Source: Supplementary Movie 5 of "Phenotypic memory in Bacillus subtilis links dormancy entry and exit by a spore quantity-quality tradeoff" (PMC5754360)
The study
The authors follow single bacteria on agarose pads through days of starvation, then add nutrients to the same pads and film the response of the same spores. They ask whether a spore's history influences its revival.

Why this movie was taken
It tests alanine dehydrogenase (Ald), an enzyme that converts alanine to pyruvate. The strain (probably BIB1300) makes extra Ald when IPTG is added. IPTG was put on the pad during starvation, after the first cells had begun to sporulate; the exact time is not given for this movie. L-alanine was added after about 90 h of starvation. Grey is bright-field; red is most likely mCherry from the rapA promoter, used as a marker of sporulation timing (RapA represses entry into sporulation). Single panel, normally one image every 20 min, 36.5 °C. Printed clock in hours, about 3 h to 99 h 40 min. Scale bar 5 µm.

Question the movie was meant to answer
After Ald is induced during starvation, how do spores formed at different times respond to L-alanine?

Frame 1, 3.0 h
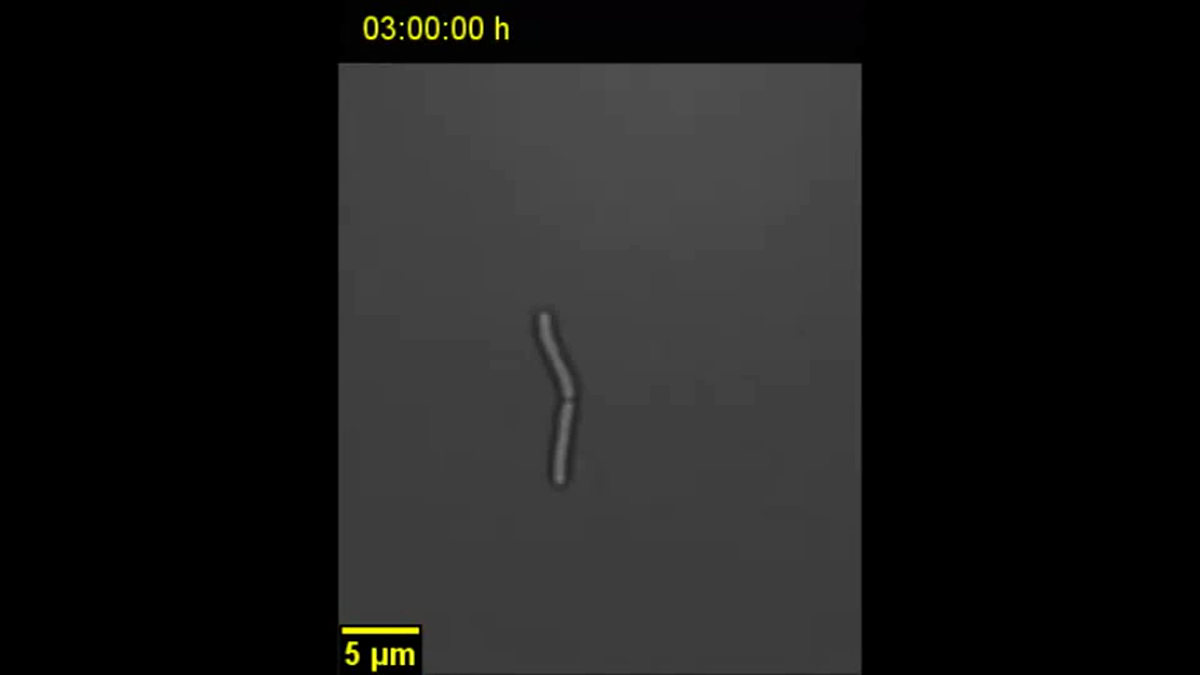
Bacillus subtilis survives starvation by turning growing rods into dormant spores. When nutrients fall, a phosphorelay activates Spo0A, and the cell divides asymmetrically. The larger mother cell engulfs the forespore, helps to wrap it in cortex and coat, then lyses. RapA dephosphorylates the relay protein Spo0F, so cells with high rapA expression should tend to sporulate later. In the finished spore, L-alanine is sensed mainly by the GerA receptor, which triggers release of calcium-dipicolinate, cortex breakdown and rehydration, followed by outgrowth if metabolism can restart.

Ald turns alanine into pyruvate, yielding NADH and ammonia. In other work, Ald is a limited stock that each division during starvation dilutes, so early spores carry more of it and grow out better on alanine than late ones (PMC7784978). Because IPTG arrives here after sporulation has begun, extra Ald should reach mainly the late spores. The experiment asks whether that removes or reverses the usual advantage of early spores.

At 3 h the lineage is still vegetative: two slender rods, each 5–6 µm long, lie end to end, separated by a narrow dark division site near the middle of the chain. This fits recent symmetric division rather than the polar septation of sporulation. Neither cell contains a refractile forespore or shows detectable rapA reporter signal, so these are probably the founders of the microcolony whose spores will be compared.

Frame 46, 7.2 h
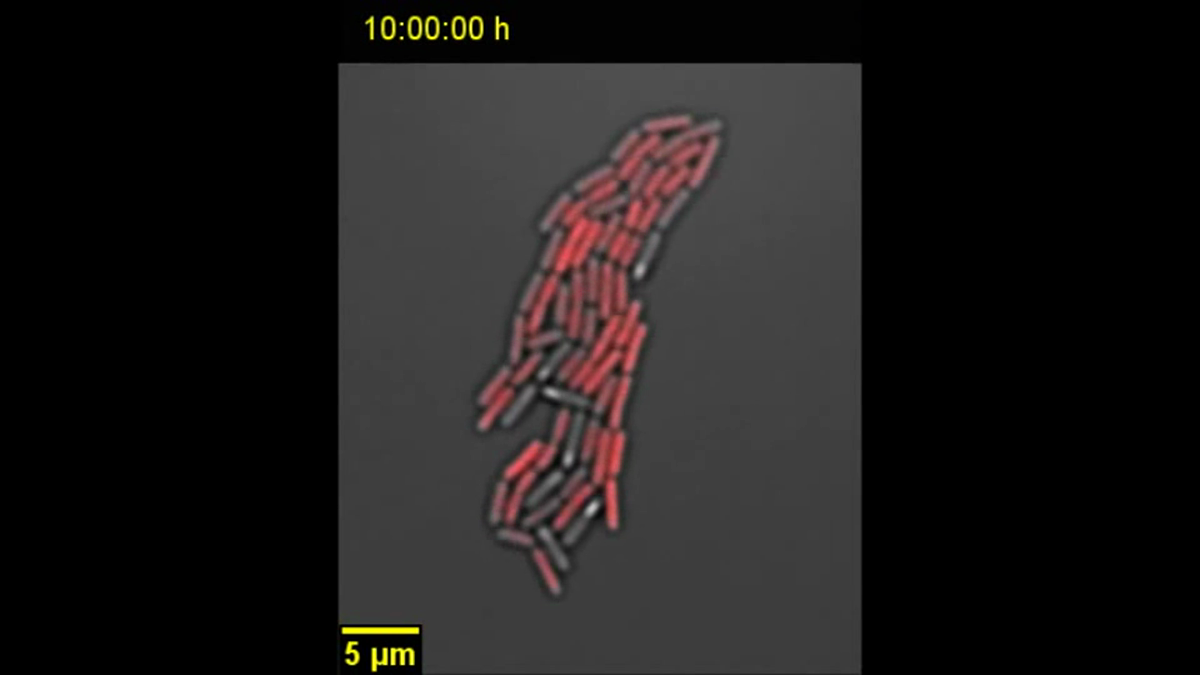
The two founders have used up their growth phase, and their descendants are now splitting into cells that sporulate early and cells that delay. By the printed clock, the lineage doubled roughly hourly to about 30 cells by 7 h 40 min and exceeds 60 by 10 h. Newer cells are only about 3 µm long, as expected when division continues while growth slows.

The rapA reporter is barely detectable at 7 h 40 min, appears in many cells by 9 h and is strong in most by 10 h, but differs between close relatives. In other work, the quorum-responsive regulator ComA activates rapA and Spo0A represses it, so crowding and starvation probably both shape this pattern. About four or five cells with little or no signal now carry a refractile forespore at one pole; the first was visible at 9 h. This fits RapA holding back sporulation in their neighbours. Since forespores usually take hours to become refractile, these cells probably committed before the reporter rose elsewhere.

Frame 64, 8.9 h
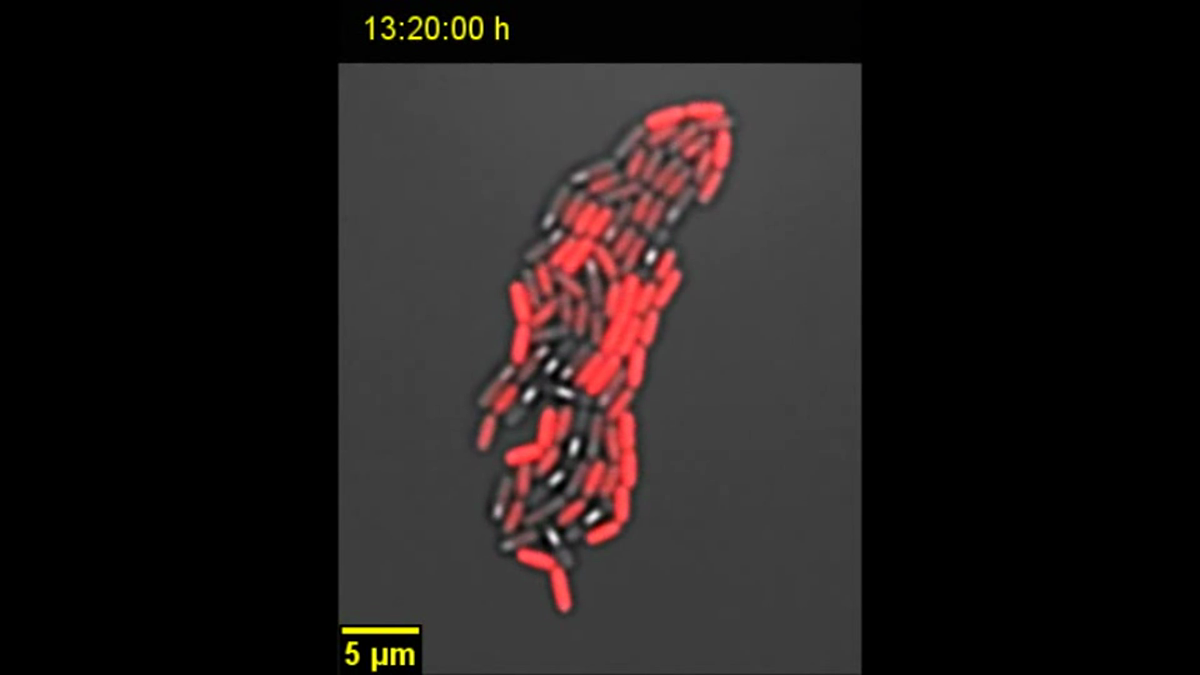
The population has now split clearly into cells that are sporulating and cells that are still growing. Refractile forespores rise from four or five to roughly a dozen or more. The first ones brighten steadily, consistent with core dehydration and cortex and coat assembly, while fainter ones appear mainly after 12 h, several in cells that had moderate rapA signal at 10 h.

Those cells have since dimmed without obvious growth, so dilution alone cannot explain it. Spo0A probably shut rapA off as it became active, with protein loss or bleaching removing the reporter. Low rapA may therefore be partly a consequence of commitment as well as a cause.

The brightest cells, many along the colony edge, lengthen and some divide, and none shows a refractile forespore. This supports RapA delaying sporulation, and residual nutrients at the edge may help. These late cells are the likeliest to load extra Ald into spores, if IPTG arrives before they commit.

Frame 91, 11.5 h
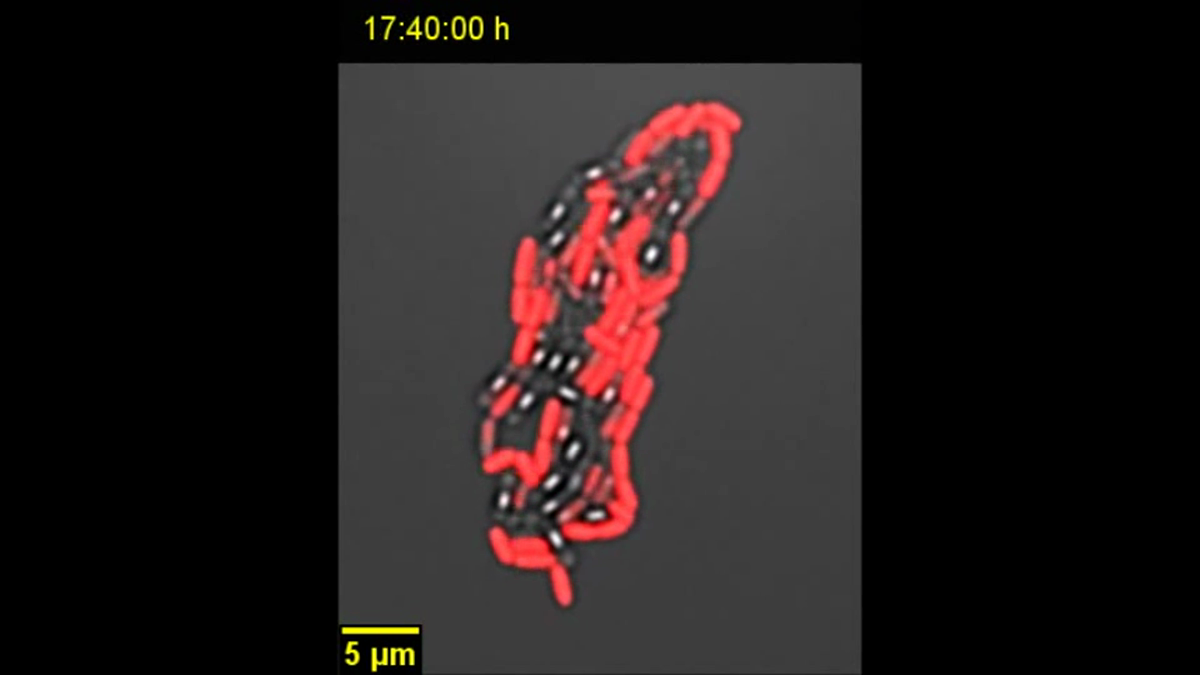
Sporulation continues while cells without spores take two opposite paths: some die and others go on growing. Refractile forespores reach about twenty, the older ones now sharply bright. Several newer ones keep a faint rapA signal, probably reporter made before the polar septum closed. If so, it shows how late spores could inherit Ald the same way, provided IPTG arrived in time.

Between the spores, many dim cells that never showed a forespore shrink to faint, grainy remnants, most clearly after 16 h, which suggests lysis. I would therefore revise the earlier reading: dimming did not always mean Spo0A activation, and some of it was probably failing cells losing protein.

The high-rapA cells lengthen, divide and buckle, at the edge and in the interior. A chain at the colony's lower tip, about 4 µm long at 12 h, reaches about 9 µm by 17 h, a slow and fairly steady gain of roughly 1 µm per hour. Nutrients released by dying neighbours may feed them, but growth does not visibly speed up as those neighbours fade. Spo0A-dependent cannibalism toxins could contribute to the deaths, but those usually kill cells with inactive Spo0A, and these presumed low-Spo0A cells thrive, so starvation-induced autolysis is at least as plausible.

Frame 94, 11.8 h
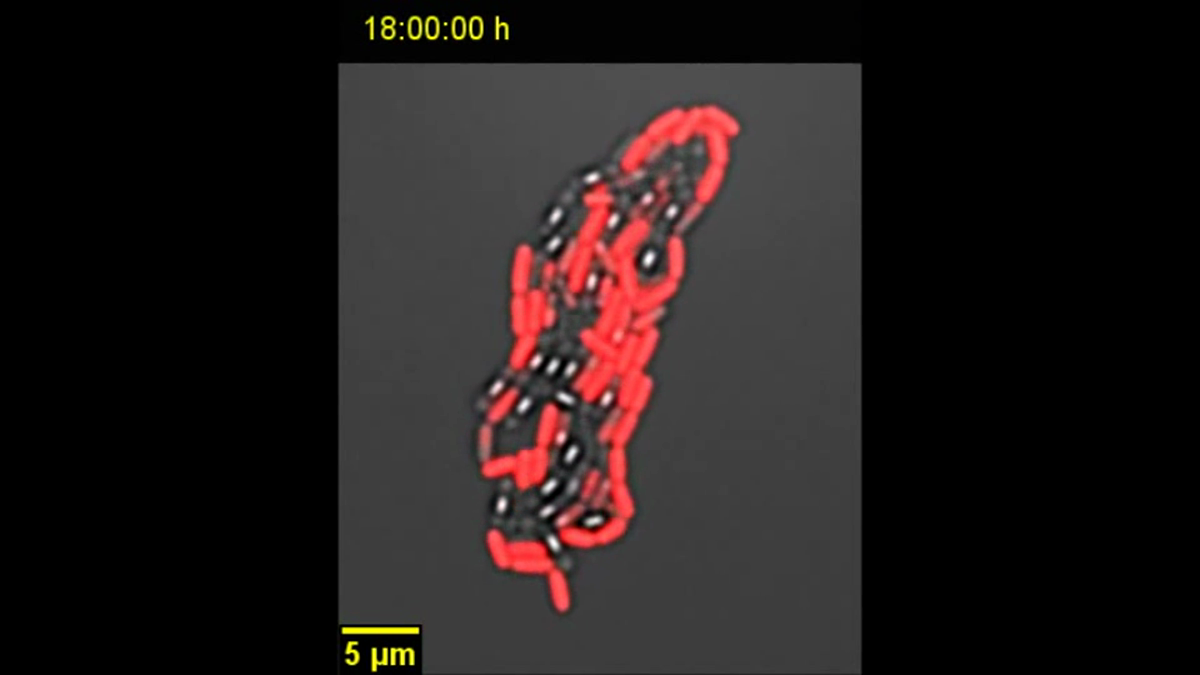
The high-rapA survivors are still growing by the 18 h clock time, and growth in a confined space is now reshaping their chains. In the lower part of the colony, a zigzag chain folds within 20 min, so that two sister segments that met at an angle lie side by side. The bend falls at a cell junction while the rods stay straight, so the junction acts as a hinge. Probably slow elongation between obstructed ends built up compression, and a division site partly cut by autolysins then gave way. The fold is faster than growth alone would explain, and needs no motility.

Just below it, a small, dim rapA-positive remnant loses its signal. Lysis of a failing cell fits the death described earlier, though displacement beneath the folding chain is possible.

The refractile spores neither increase clearly nor dim, as expected for dormant cells. The bright cells still show no clear forespores, so they remain candidates for late sporulation.

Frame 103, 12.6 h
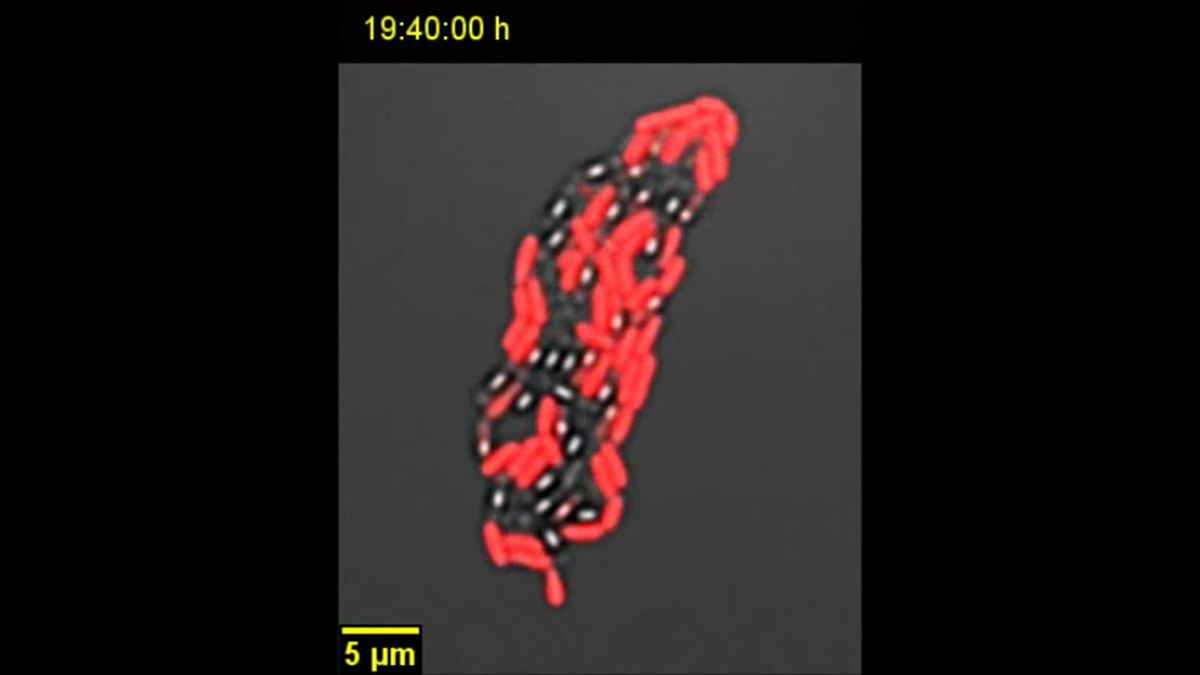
A second, later group of cells is now finishing engulfment and building spores, and their forespores carry rapA reporter. At least half a dozen cells with intermediate signal gain a refractile forespore, mostly from about 18:40. On the colony's outer edge, for example, a dim, fairly uniform cell develops a bright pole, while the rest of that cell fades and the forespore keeps its signal. The forespore probably retains mCherry trapped at polar septation; the mother cell, with Spo0A repressing rapA, may be degrading its proteins or starting to leak. These spores could inherit Ald in the same way, if IPTG came early enough.

I would therefore narrow the earlier reading: some dim rapA-positive cells were sporulating rather than dying, although others fade here without leaving a spore.

The brightest cells still lack clear forespores and keep growing modestly. By 18:20, their chains have folded again at the lower flank and rearranged at the upper tip, which supports junctions acting as hinges.

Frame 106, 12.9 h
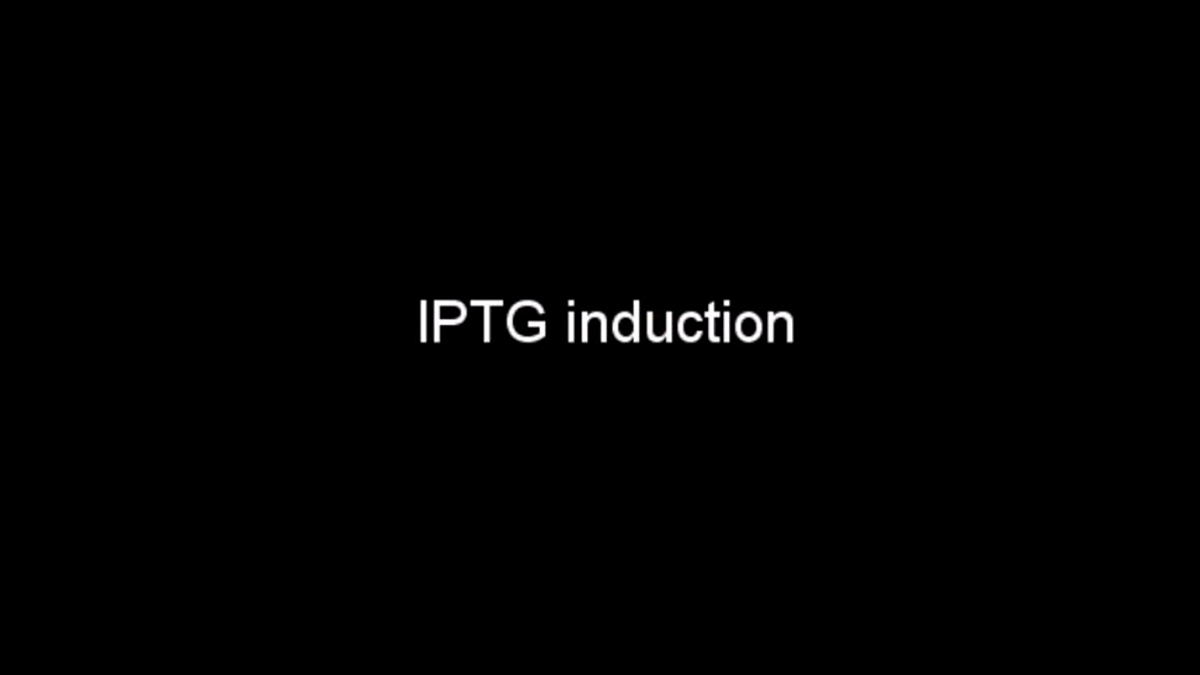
The experimenters now give the colony IPTG; a title card replaces the cells straight after 19:40, so the addition probably falls close to that time and no response is visible yet. IPTG should diffuse through the agarose and release the LacI repressor from the extra *ald* gene, but only cells still able to transcribe and translate can make much enzyme. The best candidates are the high-rapA cells, which at 19:40 were still rod-shaped and without clear forespores. Starvation may limit how much Ald they make.

The refractile spores already present probably gain little, because their cores are dehydrating and their protein synthesis is shutting down. I would therefore correct my suggestion that the rapA-marked spores seen so far might inherit extra Ald: most became refractile before induction. They could instead serve as a useful internal comparison, spores that carry progenitor protein but little induced Ald. Forespores not yet refractile could fall in between.

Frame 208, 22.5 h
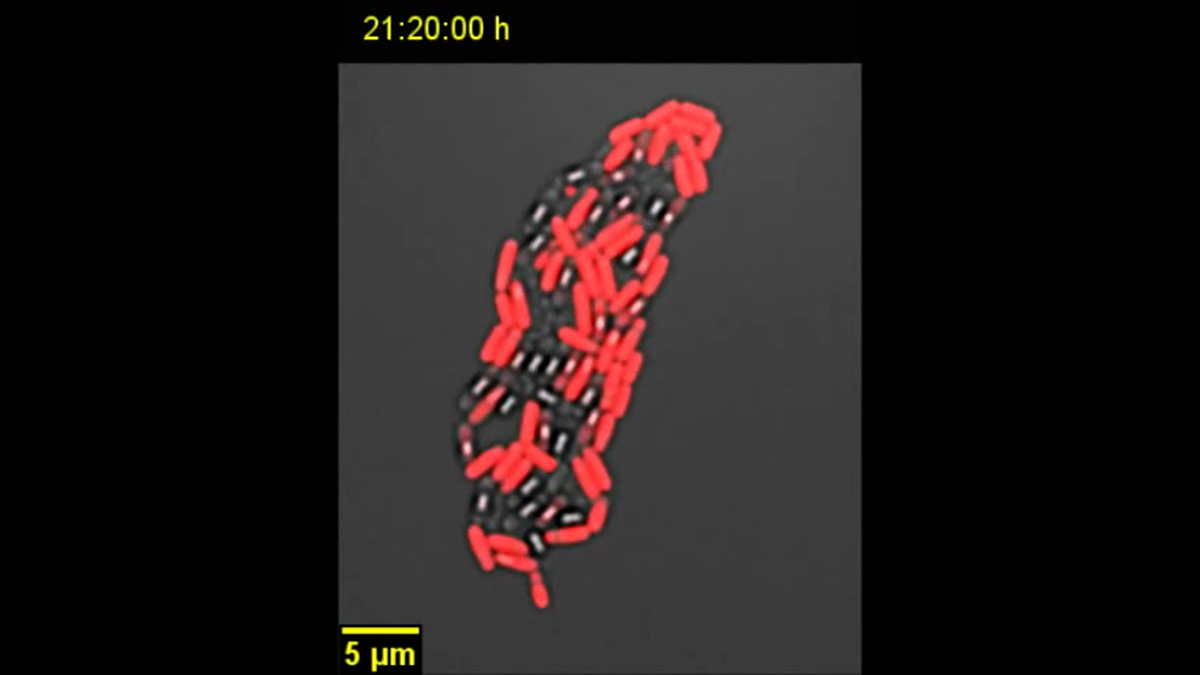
The late-sporulating part of the colony has come through IPTG addition alive, and a first few of its brighter cells now seem to be maturing forespores. By 21:20, several strongly rapA-positive rods, on both flanks and in the interior, have one paler pole, probably an engulfed forespore becoming refractile. Most other high-rapA cells remain intact rods without a clear forespore, so induction has caused no obvious widespread lysis, although Ald itself is not visible.

Timing matters for inheritance. Forespores appearing now probably septated before IPTG arrived, so any extra Ald would depend on synthesis still possible inside the developing forespore. Rods that have not yet septated could instead enclose enzyme already made by their progenitor.

The older spores stay refractile, including both unlabelled ones and those retaining rapA reporter. IPTG therefore has not visibly triggered germination, as expected for an inducer that is not a germinant.

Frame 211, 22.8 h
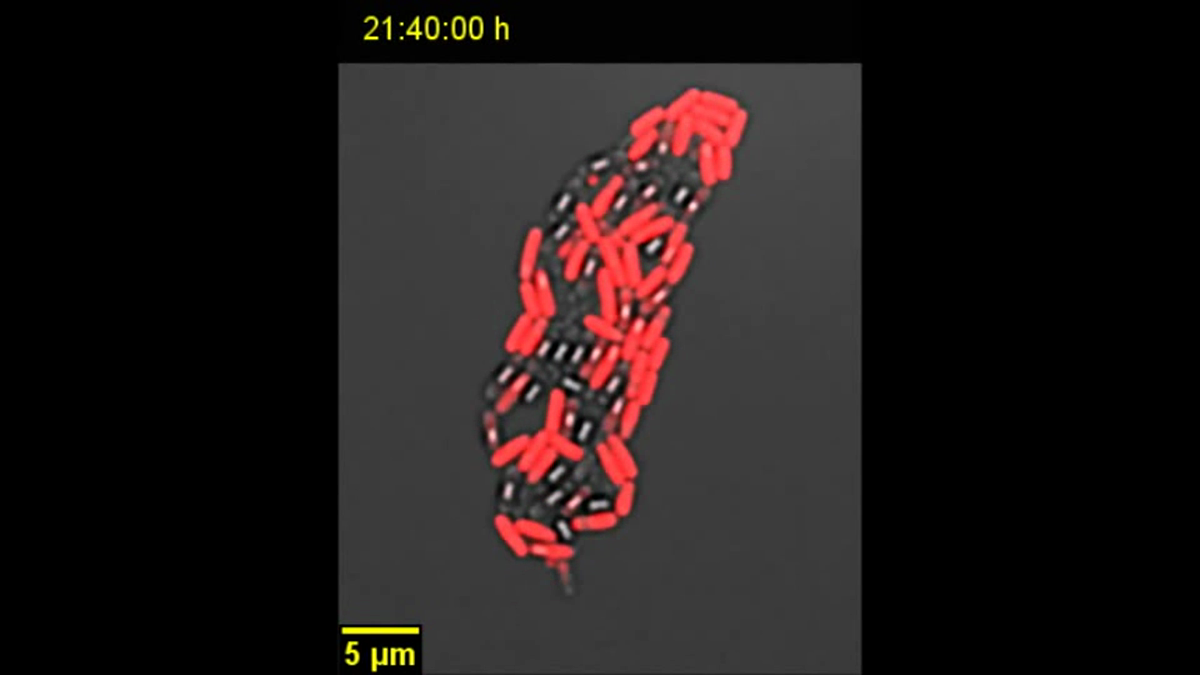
Starvation is still removing non-sporulating cells from the late group. The terminal rod at the colony's lower tip, strongly rapA-positive at 21:20, has become a thin, grey remnant with only a little residual mCherry next to its neighbour. Losing that much protein within 20 min points to envelope rupture and leakage, because repression of rapA or slow degradation would leave a dim but intact rod. No refractile spore remains, so this is probably the death of a cell that had not completed sporulation, not a mother cell releasing its spore. Autolysis under energy stress is plausible. A burden from induced Ald cannot be excluded, but cells also died before IPTG and nearly all other bright rods stay intact.

Elsewhere, sporulation advances gradually: the pale poles of a few rapA-positive rods, including one on the flank, stand out slightly more, as expected for maturing forespores. The older spores remain refractile and dormant.

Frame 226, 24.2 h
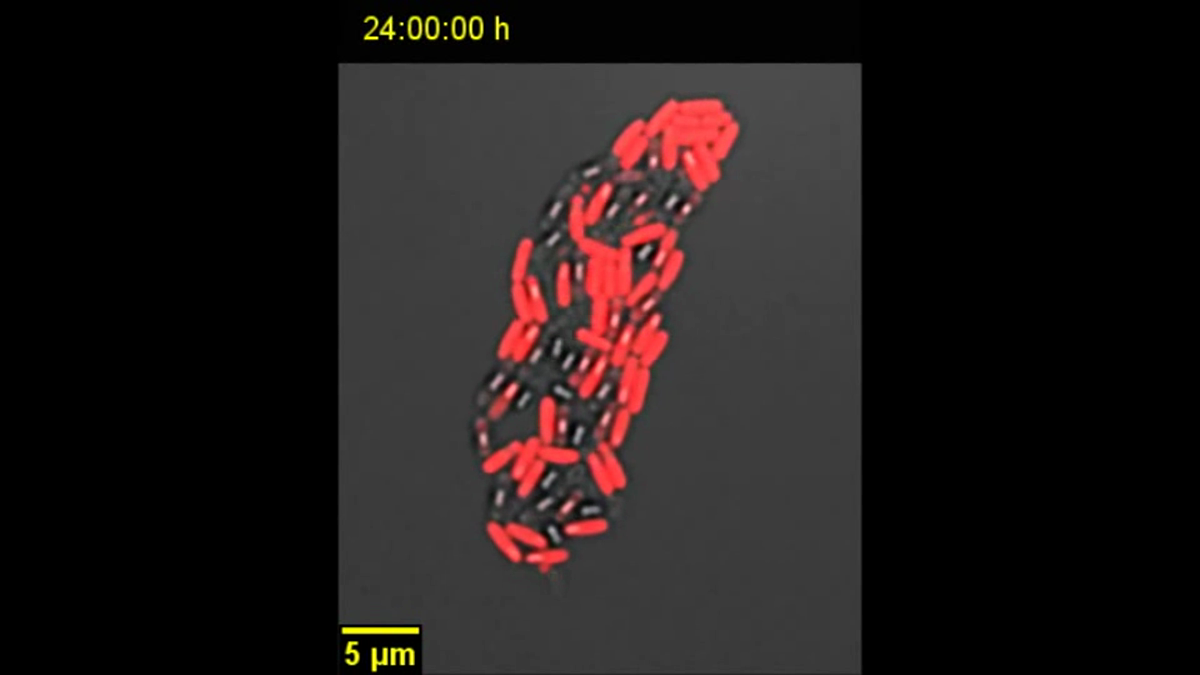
The late group is still splitting between sporulation and death, now at a slow pace. On the lower flank, a strongly rapA-positive rod that was intact at 22:00 is gone by 22:40, leaving a faint grey trace and no refractile spore. As with the tip cell, whose remnant has also nearly faded, this fits lysis before sporulation was complete. A dimmer interior cell seems to be lost in the same interval, though crowding makes it hard to follow.

Also by 22:40, the upper interior rods swing into a tight, side-by-side bundle. They show little clear lengthening, so the cause is probably lost support from lysed neighbours or relaxing chain stress rather than growth.

On both flanks and near the upper tip, pale poles gradually stand out within rapA-positive rods, as expected while cortex and coat mature. Most other bright rods remain intact without a clear forespore. The older spores stay refractile; a few in the central row are merely displaced by 24:00, with no sign of germination.

